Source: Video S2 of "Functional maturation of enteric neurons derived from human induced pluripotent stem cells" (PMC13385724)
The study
The authors differentiate two control human iPSC lines (WAB-00033 and WAB-00263) into enteric nervous system cells, neurons and glia, in a dish, and use gene expression, immunostaining and live calcium imaging to follow the cultures over about two months.

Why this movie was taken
It is one of the weekly tests with high potassium (75 mM K+), used to depolarise cells. The culture is at day 43 of differentiation (label D43); which of the two lines is not stated. Cells are loaded with the dye Fluo-4 AM (shown in grey, brighter when intracellular calcium rises); the dye does not distinguish neurons from glia. Single panel, widefield fluorescence, 20x objective, 37°C, with constant perfusion. 2 frames per second for 1 min; clock top left (mm:ss). High K+ is applied locally from 00:10 to 00:15, marked by a label top right. No scale bar is visible in the first and last frames.

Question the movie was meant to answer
Does intracellular calcium change in these cells when high K+ is applied, and if so in which cells, when, and for how long?

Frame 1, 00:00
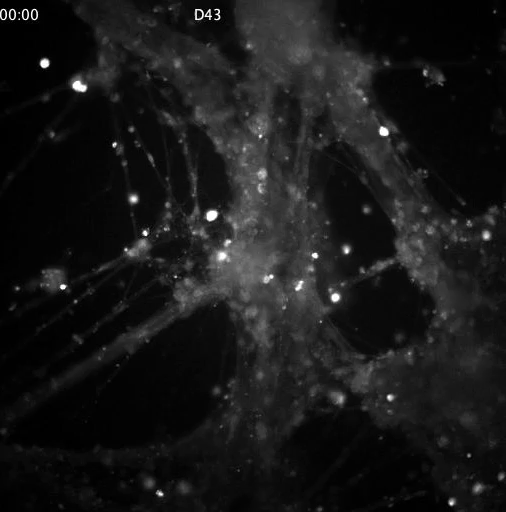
The culture has gathered into a ganglion-like network. Cells crowd into thick, multilayered cords and clumps, and fine beaded processes, probably neurites alone or in bundles, cross the nearly empty gaps between them. Such a mix should contain enteric neurons and glia, but Fluo-4 loads both, so identity cannot be read here.

At rest, cells of this kind hold cytosolic calcium near 100 nM, using pumps and exchangers to work against a steep inward gradient. Raising external K+ to 75 mM should move the potassium equilibrium potential to roughly -15 to -20 mV. Cells with a K+-dominated resting potential would then depolarise, and those with voltage-gated calcium channels would admit calcium. The test therefore asks which cells have that machinery and how fast they clear the load. Glia usually respond less directly, often through transmitters such as ATP released by neurons.

Before the stimulus, the cords, somata and processes are uniformly dim, consistent with low resting calcium, although Fluo-4 intensity also depends on dye loading and tissue thickness. The few very bright, compact round bodies, many lying alone in the gaps or on the cords, are probably dying cells or debris with saturated dye rather than active neurons. One frame cannot exclude spontaneous activity.

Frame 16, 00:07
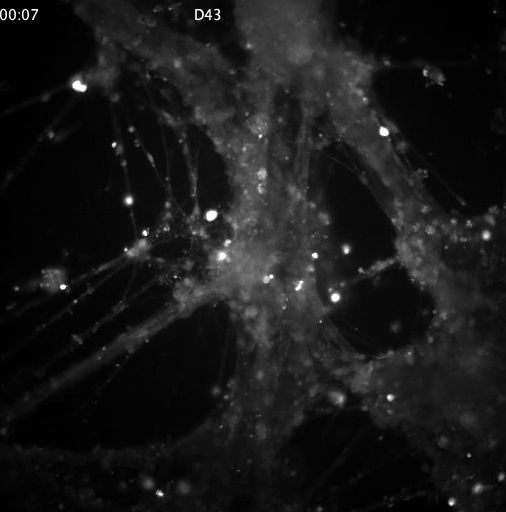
The culture stays at rest through these seven seconds before high K+. Fluo-4 signal in the cords, clumped somata and neurites holds steady, with no cell flashing and no wave crossing the network, so calcium extrusion is probably keeping pace with leak. Bursts of action potentials in enteric neurons usually give Fluo-4 transients lasting about a second or more, so strong synchronous firing is unlikely here. Single spikes, or small events in cells buried in the thick cords, could still be missed. This quiet period gives a stable baseline for judging the response.

The only clear changes are movements. A bright round body in the gap beside the upper-left cord drifts away and leaves the field within about four seconds, and a fainter one in the right-hand gap is also carried off, probably by the perfusion. This supports reading these loose bodies as detached, dying cells or debris. The bright body beside a fine neurite shifts only slightly, so it is probably tethered there.

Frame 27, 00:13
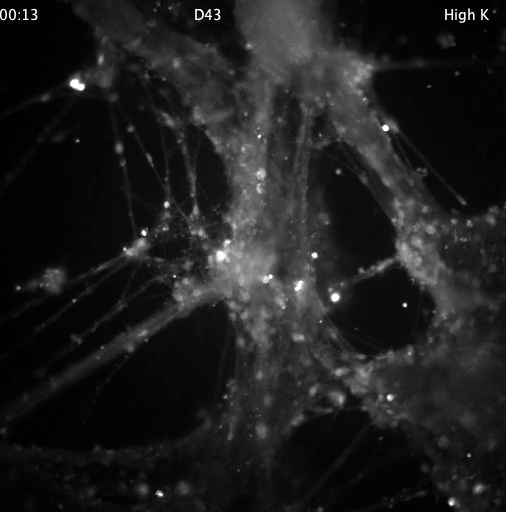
High K+ is now raising cytosolic calcium, and the rise starts on the right side of the network. The stimulus label appears at about 00:09-00:10, but the cords stay at baseline until about 00:12. The right-hand cord and the lower-right tissue rise first, the upper-right junction, the central clump and the somata below it follow within a fraction of a second, and the thick left bundle and left neurite junction come last, about half a second to a second behind the lower right. Loose bodies drift leftward in the gaps during the application, so the order probably shows K+ sweeping across with the flow. The 2-3 s lag is then mostly delivery, since voltage-gated calcium channels open within milliseconds of depolarisation. An intercellular wave or synaptic recruitment could add to it. The lower-right sheet gains little signal in absolute terms because it is dim at rest, yet it is among the earliest to respond.

At stimulus onset, flow sweeps away several bright round bodies and slightly shifts the image. The calcium rise comes about 2.5 s after that jolt, so the jolt did not cause it. The body beside the fine left neurite also goes, so any tether was weak. The remaining bright bodies barely change, consistent with dead cells or saturated dye.

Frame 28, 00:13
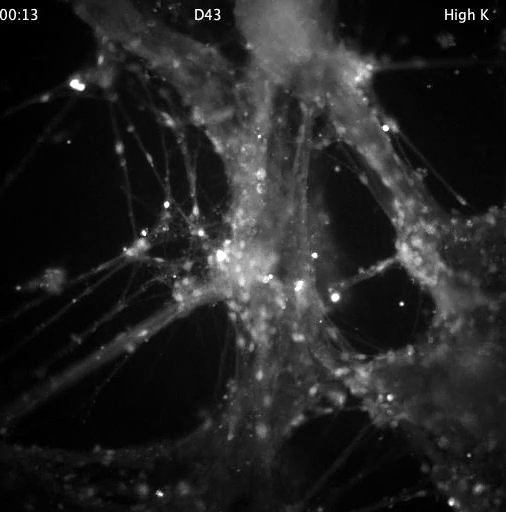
Calcium is still climbing half a second later, and more cells are joining in. Fluo-4 signal rises further at the upper-right junction, down the right-hand cord and in the central clump, where individual rounded somata now stand out from the dimmer tissue around them. The upper-left cord also brightens, including one elongated cell profile that was barely distinguishable before. So do a spindle-shaped spot on the thick left bundle and a few swellings or small somata among the fine left neurites.

Fluo-4 binds calcium within milliseconds, so this ramp probably reflects K+ still building up locally and continued entry through voltage-gated channels, perhaps amplified by release from the endoplasmic reticulum. The later joiners lie mainly on the left, which fits K+ reaching them last. They could also be less excitable or recruited by neighbours, and cell shape does not show whether they are glia. The pale central strands, the thick left bundle and the elongated cell are behind the rest. The lower-right sheet is not behind: it keeps rising in step with the right-hand cord, only from a dimmer start. The brightest round bodies barely change, though saturation may hide a rise.

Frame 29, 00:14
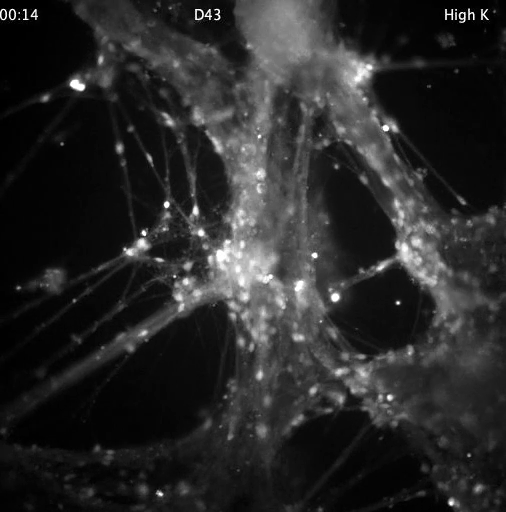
Calcium keeps rising, and the response is now resolving into individual cells rather than a general brightening of the cords. Fluo-4 signal climbs further in rounded somata of the central clump and in the small group just to its left. It also rises in a string of cells along the right-hand cord and in the elongated cell on the edge of the upper-left cord. Several of these responders line the cord margins, perhaps because K+ reaches exposed cells before those buried inside, although deep cells are also blurred by out-of-focus light.

The short process reaching from the right cord into the gap also brightens along its length, most in a spindle-shaped swelling near its base that is probably a soma lying on it. Calcium is probably entering the process locally too, through voltage-gated channels. No responding cell is clearly dimming yet: with K+ still being applied, entry outpaces extrusion. The pale central strands and the lower-right sheet are rising as well, the sheet well advanced and the strands behind, so recruitment is broad but differs in timing and strength.

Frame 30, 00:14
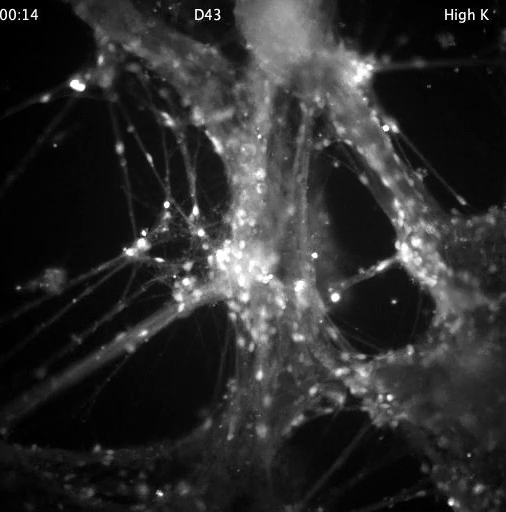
Calcium is still accumulating in cells that had already responded, and over this half second the response deepens more than it spreads. Fluo-4 signal rises further in the rounded somata of the central clump, the chain of cells along the right-hand cord, the elongated cell at the upper-left cord margin and the small cluster where the left neurites meet. The short process from the right cord also gains signal, most strongly near its base. With K+ still being applied, calcium entry through voltage-gated channels probably continues to exceed extrusion and mitochondrial uptake, and none of these cells is clearly dimming.

The blurred glow within the central clump strengthens too, so cells or neurites below the focal plane are probably responding. This weakens the earlier idea that exposed margin cells respond first, although scattered light from bright neighbours could contribute. The central strands and the lower-right sheet each gain about an eighth of their full response here, the same share as the clump. The unevenness is therefore one of size and timing, with the right side closest to its peak and the left bundle, strands and elongated cell still furthest from theirs.

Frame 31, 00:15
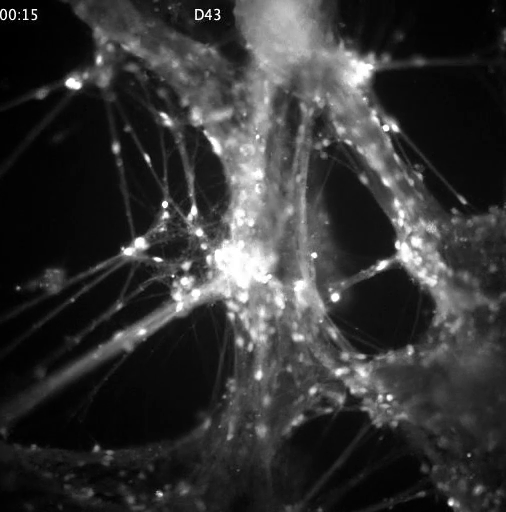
Calcium steps up across the whole network in half a second, most steeply in the regions that had lagged. The thick left bundle gains about a third of its entire response at once, and the elongated cell nearly half. The pale central strands and the cord above the clump gain about a quarter to nearly a third, against a tenth or so per frame before. The central clump climbs too, and its rounded somata merge into a glow at the display's limit, hiding single-cell timing. The right-hand cord and lower-right sheet, already far along, rise by a smaller share.

The step arrives as the stimulus label disappears and the image shifts slightly, so a change of flow that pushed a last pulse of concentrated K+ leftward is a simple explanation, and a small focus change could add to it. A threshold crossed together, with firing or calcium release from stores, would look similar. Axons in the bundle may carry action potentials, but two frames per second cannot show direction and K+ could depolarise them directly. No region is clearly recovering yet, as expected while K+ lingers and extrusion takes seconds.

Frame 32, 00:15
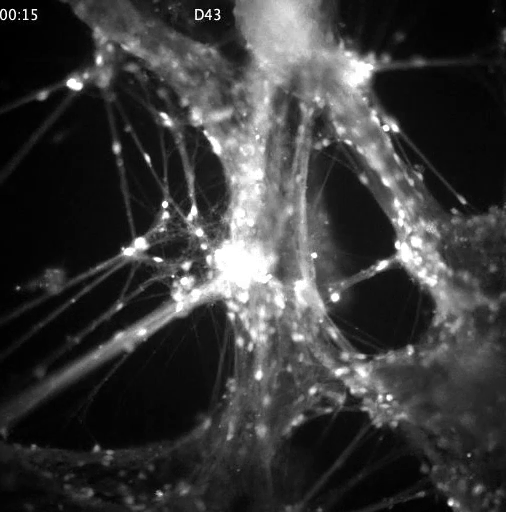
Calcium continues to rise across the network half a second after the stimulus label vanished, bringing most regions to or near their peak. The clump's saturated area fills in and widens, and the cord directly above brightens in both its somata and the haze between them. The pale central strands and thick left bundle gain about a fifth of their full response. The right-hand cord, the lower-right sheet and the base of the short process also rise, by a smaller share. Lingering K+ probably keeps voltage-gated calcium channels open, while firing, transmitter release or store release may add to the load.

This makes the response culture-wide: nearly all the tissue now stands well above rest, typically at more than twice its resting Fluo-4 signal. So wide a response is more than would be expected if only scattered neurons were excitable, though out-of-focus light and neurites threading between cells spread the signal. Some of the apparent widening around the clump must also be scattered light, so this is not clear evidence of a wave travelling up the cord. No group of cells is clearly recovering yet.

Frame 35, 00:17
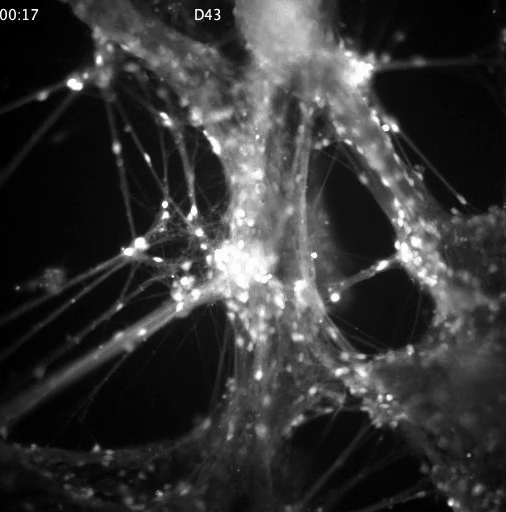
Calcium is now falling almost everywhere, the first clear recovery since high K+ arrived. Over a second and a half the thick left bundle loses about a quarter of its response, the cord above the clump, the lower-right sheet and the central clump about a fifth, and the right-hand cord about a seventh. The clump's saturated glow shrinks and individual rounded somata reappear. Local K+ is probably washing out, so these cells repolarise, voltage-gated calcium channels close, and plasma-membrane pumps, sodium-calcium exchange and uptake into the ER and mitochondria overtake entry. Channel inactivation or the end of a firing burst could contribute.

The upper-right junction, the small somata among the left neurites and the elongated cell at the upper-left cord margin lose less, about a tenth or less. Saturation hides part of the fall at the junction. Slower clearance or lingering K+ could explain the others. The bundle is mostly neurites, whose large surface for their volume should speed extrusion, which fits its quick fall. Bleaching is an unlikely cause, because signal was steady for ten seconds before the stimulus.

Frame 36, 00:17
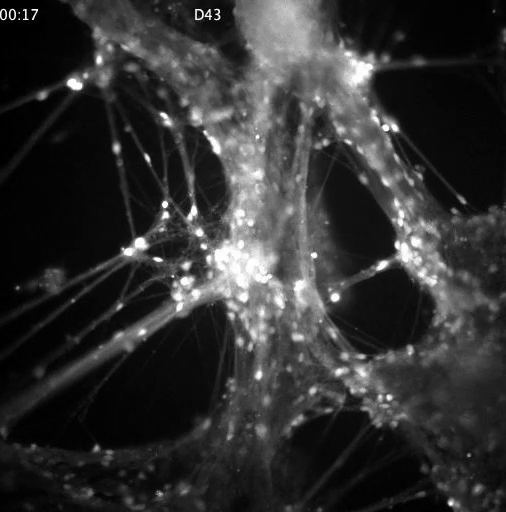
Calcium keeps falling across the network, continuing the recovery half a second on. The central clump, the cord above it, the right-hand cord and the lower-right sheet each lose a further tenth or so of their response, and the thick left bundle slightly more. The clump's saturated core shrinks and breaks up at the edges, so more rounded somata separate from the glow. Clearance now exceeds entry in every responding region, but most cells remain far above rest.

The decline is slower than the surge that preceded it, as expected if pumps, exchangers and organelles must remove a load that entered quickly, while calcium bound to cytosolic buffers and the dye is gradually released. Slow K+ washout could stretch the decay too. The somata among the left neurites, the elongated cell at the upper-left cord margin and the base of the short process are falling too, but from a later or slower start. Regional differences are therefore in rate, not in whether cells recover, and saturation still hides part of the fall in the brightest somata. No new group of cells is clearly recruited.

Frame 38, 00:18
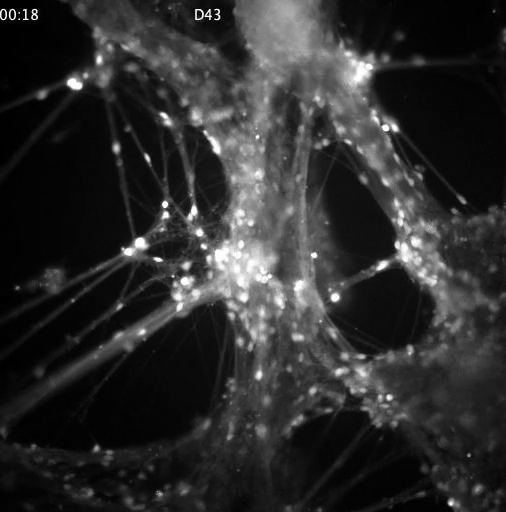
Recovery runs quickly through all the responding regions. In about a second the network's average response falls from roughly three quarters to under two thirds of its peak. The central clump loses signal and its saturated core breaks into separate somata. The cord above, the thick left bundle, the right-hand cord and the lower-right sheet fall by similar or slightly larger shares. The upper-right junction, long held at the display's limit, also dims clearly. Calcium clearance therefore exceeds entry throughout, probably because K+ is washing out and voltage-gated channels have closed or inactivated.

The short process from the right cord is losing signal along its length, and so are the small somata among the left neurites, though these lag. Local differences in K+ washout, neurite-to-soma ratio or calcium buffering could set the rates, and this movie cannot separate them. Many somata remain well above rest, as expected while pumps, exchangers and organelles work through the load, and no new cells are clearly recruited.

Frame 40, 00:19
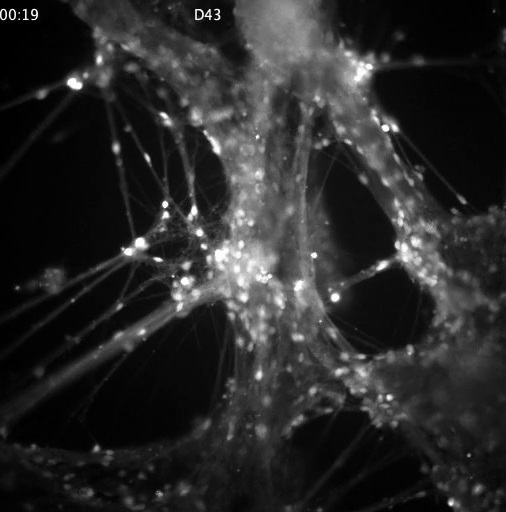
Calcium clearance continues steadily and brings the network's average response to about half its peak, some four seconds after that peak. Over this second the central clump, the cord above and the thick left bundle fall below half, while the right-hand cord and upper-right junction stay a little above it. The somata among the left neurites and the elongated cell at the upper-left cord margin still hold about two thirds of theirs. No cell clearly re-fires or newly joins.

The absolute fall is becoming gentler than when the clump's glow first collapsed, as expected for a roughly exponential decay: pumps and exchangers slow as calcium drops. Mitochondria that took up calcium during the peak may also release it back, and residual K+ could hold some cells partly depolarised. Fluo-4 half-saturates near 350 nM, so in the brightest somata a sizeable fall in calcium may dim the signal less than expected. The short process from the right cord keeps dimming with its parent cord.

In cultured mouse enteric neurons, fast upstrokes followed by exponential-type decay mark the neuronal response to this stimulus, whereas glia give slower, rounded, delayed transients [PMC3801083]. The shape here is mostly of the first kind.

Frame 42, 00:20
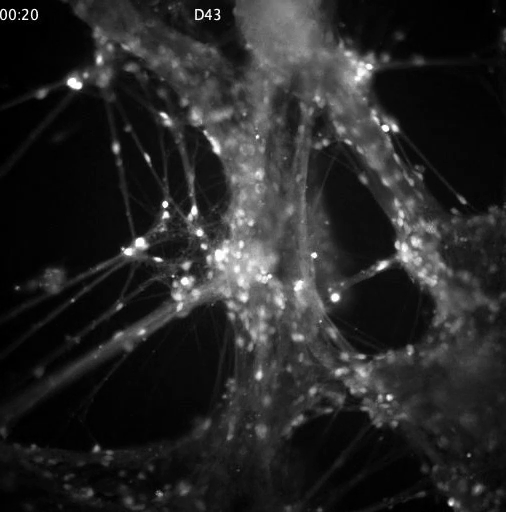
Calcium clearance continues without a change of phase. Over about a second the network's average response drops from about half to a little over two fifths of its peak. The central clump, the cord above it and the right-hand cord all dim, while the individual somata keep the same pattern. About five and a half seconds after the stimulus label vanished, many responders still sit well above rest. The response is therefore a fast load with a decay lasting many seconds, not a brief spike.

Removal clearly outpaces supply, whether that supply is calcium leaving mitochondria or entry in cells that residual K+ keeps partly depolarised. Steady local firing could also slow the fall, since single spikes would blur together at two frames per second. Synchronous rebound bursting is unlikely, because no group of cells brightens again.

The short process from the right cord and the somata among the left neurites fall too. These somata and the elongated cell at the upper-left cord margin are the slowest, still above half their peak rise when the thick left bundle is below a third. Their slower clearance is now measurable, although dye close to saturation would exaggerate it in the brightest of them.

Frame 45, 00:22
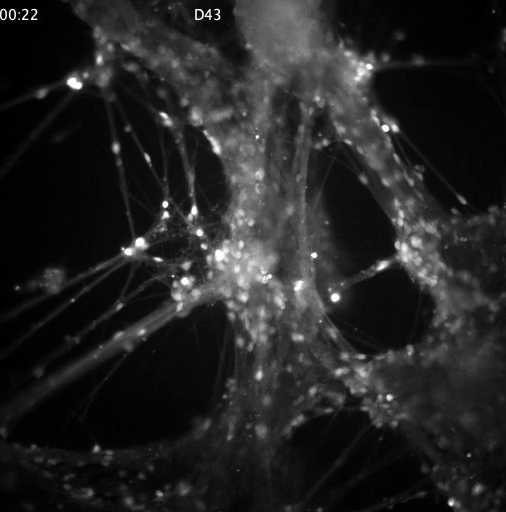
Calcium clearance continues along the same decay, with no new phase. Over about a second and a half the central clump and the cord above it drop below a third of their peak response and the right-hand cord to about two fifths, while the same somata stay brightest and none clearly re-fires. Bleaching contributes little: signal was level for the ten seconds before high K+, whereas this fall is large and differs between regions.

Many responders remain well above rest about seven seconds after the stimulus label vanished. If residual K+ still holds them partly depolarised, it would also weaken sodium-calcium exchange, which extrudes calcium best at negative potentials, leaving more of the work to slower, high-affinity ATP-driven pumps. The movie cannot separate this from calcium returning from mitochondria. The short process from the right cord dims further, and the somata among the left neurites are falling too, but they still hold about half of their peak response, so the slower recovery of these outlying cells persists.

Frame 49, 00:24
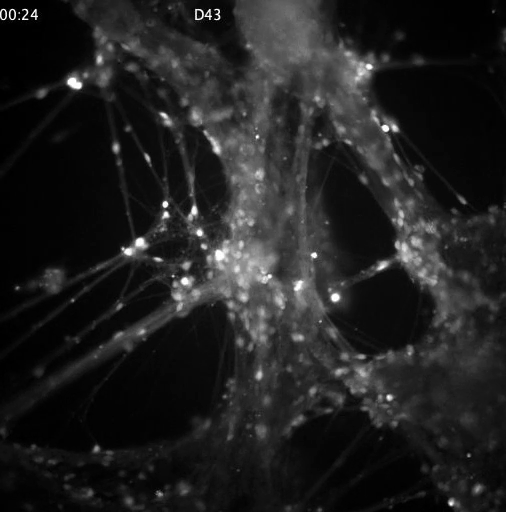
Calcium in the network keeps draining: over about two seconds the average response falls from about a third to a quarter of its peak. The central clump, the cord above it, the right-hand cord and the lower-right sheet all take part. Their somata keep the same pattern and none clearly re-fires. About nine seconds after the stimulus label vanished, removal still clearly exceeds whatever is supplying calcium, although each second now clears less as the load shrinks.

No second set of cells lights up in this interval. In enteric cultures, glia do not respond directly to high K+ but follow neurons with a delayed, slower transient that depends on ATP [PMC3801083], and in mouse submucosal ganglia some delayed glial responses start 16-20 s after the stimulus [PMC5403822]. A delayed wave could therefore still come. Glia may also have responded unseen among the neurons, lie hidden in the thick cords, or lack that coupling at day 43; Fluo-4 alone cannot say which.

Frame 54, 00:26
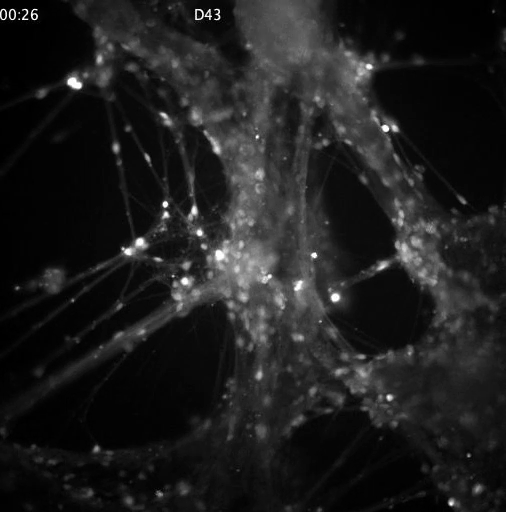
The network continues its smooth recovery: over about two and a half seconds its average response falls from a quarter to under a fifth of the peak. The thick left bundle and the cord above the clump are below a tenth, the central clump near a sixth, and the right-hand cord and upper-right junction near a quarter. About eleven seconds after the stimulus label vanished, calcium removal still exceeds supply throughout.

The fading is smooth and shared by neighbouring cells, with no group of somata flickering in and out. That argues against slow, synchronised bursting as what holds calcium up. Unsynchronised firing, residual K+ and calcium returning from mitochondria all remain possible. The spread of recovery is now wide. Neurite-rich tissue such as the left bundle and the long process leaving the upper-right junction is almost back to rest, while the somata among the left neurites keep about a third of their response and the elongated cell at the upper-left cord margin about two fifths. A larger surface for their volume would let neurites extrude calcium faster, though K+ may also have left these exposed places sooner. The short process from the right-hand cord keeps dimming.

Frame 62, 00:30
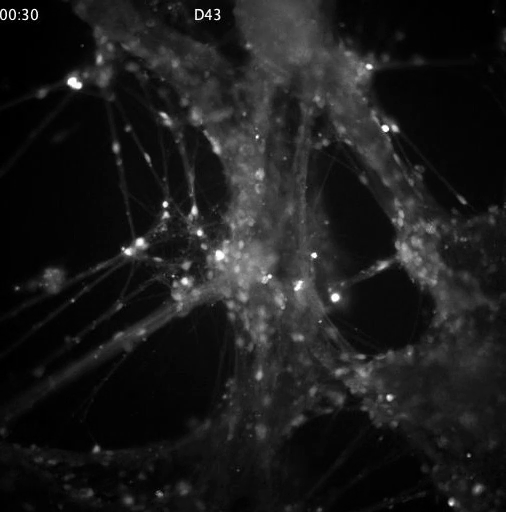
Calcium clearance continues over these four seconds, taking the average response to about a tenth of its peak roughly fifteen seconds after the stimulus label vanished. Fluo-4 signal falls smoothly in the central clump, the cord above it and the right-hand cord, and the short process dims with its parent cord, most visibly toward its base.

A new event begins in the small isolated cluster beside the far-left neurites. One cell at its upper edge, which had stayed flat through high K+, starts to gain Fluo-4 signal from about 00:28 and is roughly a quarter brighter by 00:30, while its cluster neighbours and the adjacent neurites do not follow. Calcium is probably entering this cell or leaving its stores on its own schedule. Because it did not rise when K+ depolarised the rest of the network, a shortage of voltage-gated calcium channels, or K+ having missed it, is likely. Elsewhere no cell clearly re-fires or joins.

Many somata, mainly among the left neurites and at the upper-left cord margin, still appear above rest.

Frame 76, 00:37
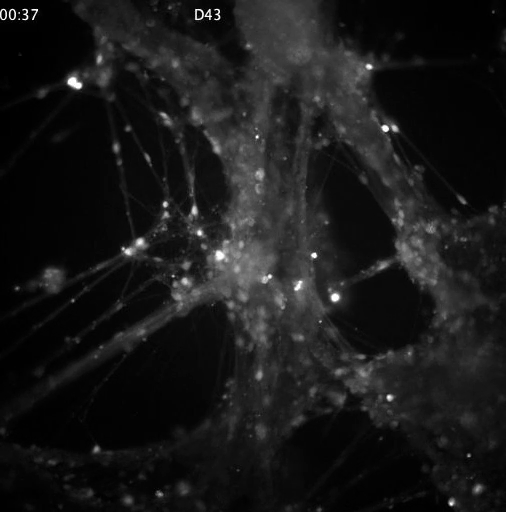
One cell in the isolated cluster beside the far-left neurites completes most of a slow calcium transient while the rest of the network recovers. Its Fluo-4 signal climbs to about 00:33, reaching nearly twice its earlier level, and has largely fallen again by 00:37. The rest of the cluster and the neurites beside it do not follow. The outline stays fixed as it brightens, so this is a living cell, not a drifting body.

The rise and fall are almost symmetrical and about six and a half seconds wide at half height. In mixed enteric cultures neurons answer high K+ with a fast upstroke and exponential decay, while glia give delayed, near-Gaussian transients driven by neuronal ATP [PMC3801083]. This cell ignored the K+ pulse and fired about twenty seconds later, so it could be a glial cell or progenitor releasing stored calcium. It could equally be spontaneous, and the dye cannot identify it.

Elsewhere calcium clearance continues smoothly: the clump, the cord above it, the right-hand cord and its short process approach their resting level, and no other cell clearly joins. The responding somata keep their outlines and positions, which fits living cells handling a reversible load rather than lysing.

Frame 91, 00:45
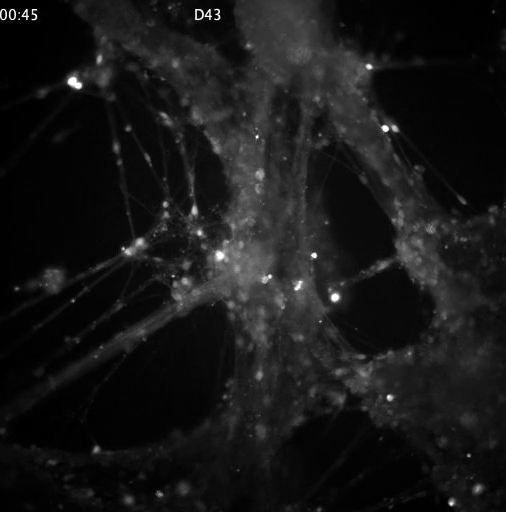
Calcium in the network is settling at its resting level. Over these eight seconds Fluo-4 signal falls only slightly in the central clump, the right-hand cord and its short process, and the average signal is back where it stood just before the response. The small somata among the left neurites and the elongated cell at the upper-left cord margin are slightly above rest and still recovering, the slowest of the responders. At this pace, bleaching or dye loss could account for much of the change.

The cell in the isolated far-left cluster finishes its own transient, back at its starting level by about 00:42. It recovers without recruiting its neighbours, so the event stayed within one cell.

About 30 seconds after the stimulus label vanished, none of the K+ responders clearly re-fires and no rebound wave crosses the cords. The network therefore shows no sign that one depolarisation sets off self-sustaining activity. In some enteric neurons, a calcium load opens calcium-activated K+ channels and suppresses firing for many seconds. That could contribute here, but the culture was equally quiet before high K+, so low spontaneous activity is the simpler explanation.

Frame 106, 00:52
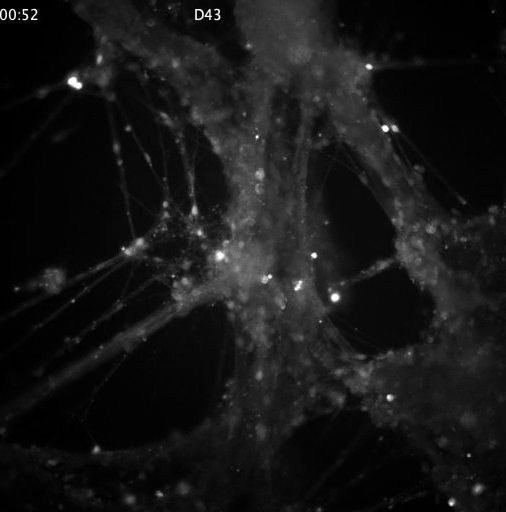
The network has almost stopped changing. Over these seven seconds Fluo-4 signal in the central clump, the cord above it and the right-hand cord fades at most slightly, and no responder clearly re-fires or joins. Calcium entry and removal are therefore close to balanced about 37 seconds after the stimulus label vanished, although so small a loss could also be bleaching or dye leakage. In the isolated far-left cluster the cell that had its own transient stays at rest, while a second cell on the opposite side drifts up very slightly.

No group of cells shows a late secondary rise, and the somata and fine left neurites keep their outlines without visible swelling or new beading. In other neurons, excessive calcium loading can end in such a delayed rise as mitochondria and pumps fail, so most cells here probably handled this brief load within their capacity. Two compact bodies are exceptions: one at the upper-right junction and one on the right cord's outer edge, both dim before the response, rose with high K+ and remain near the display's limit or well above their start. They may be failing to clear calcium. Whether the other responders have regained full excitability is unknown; a second high-K+ pulse would be needed to test that.

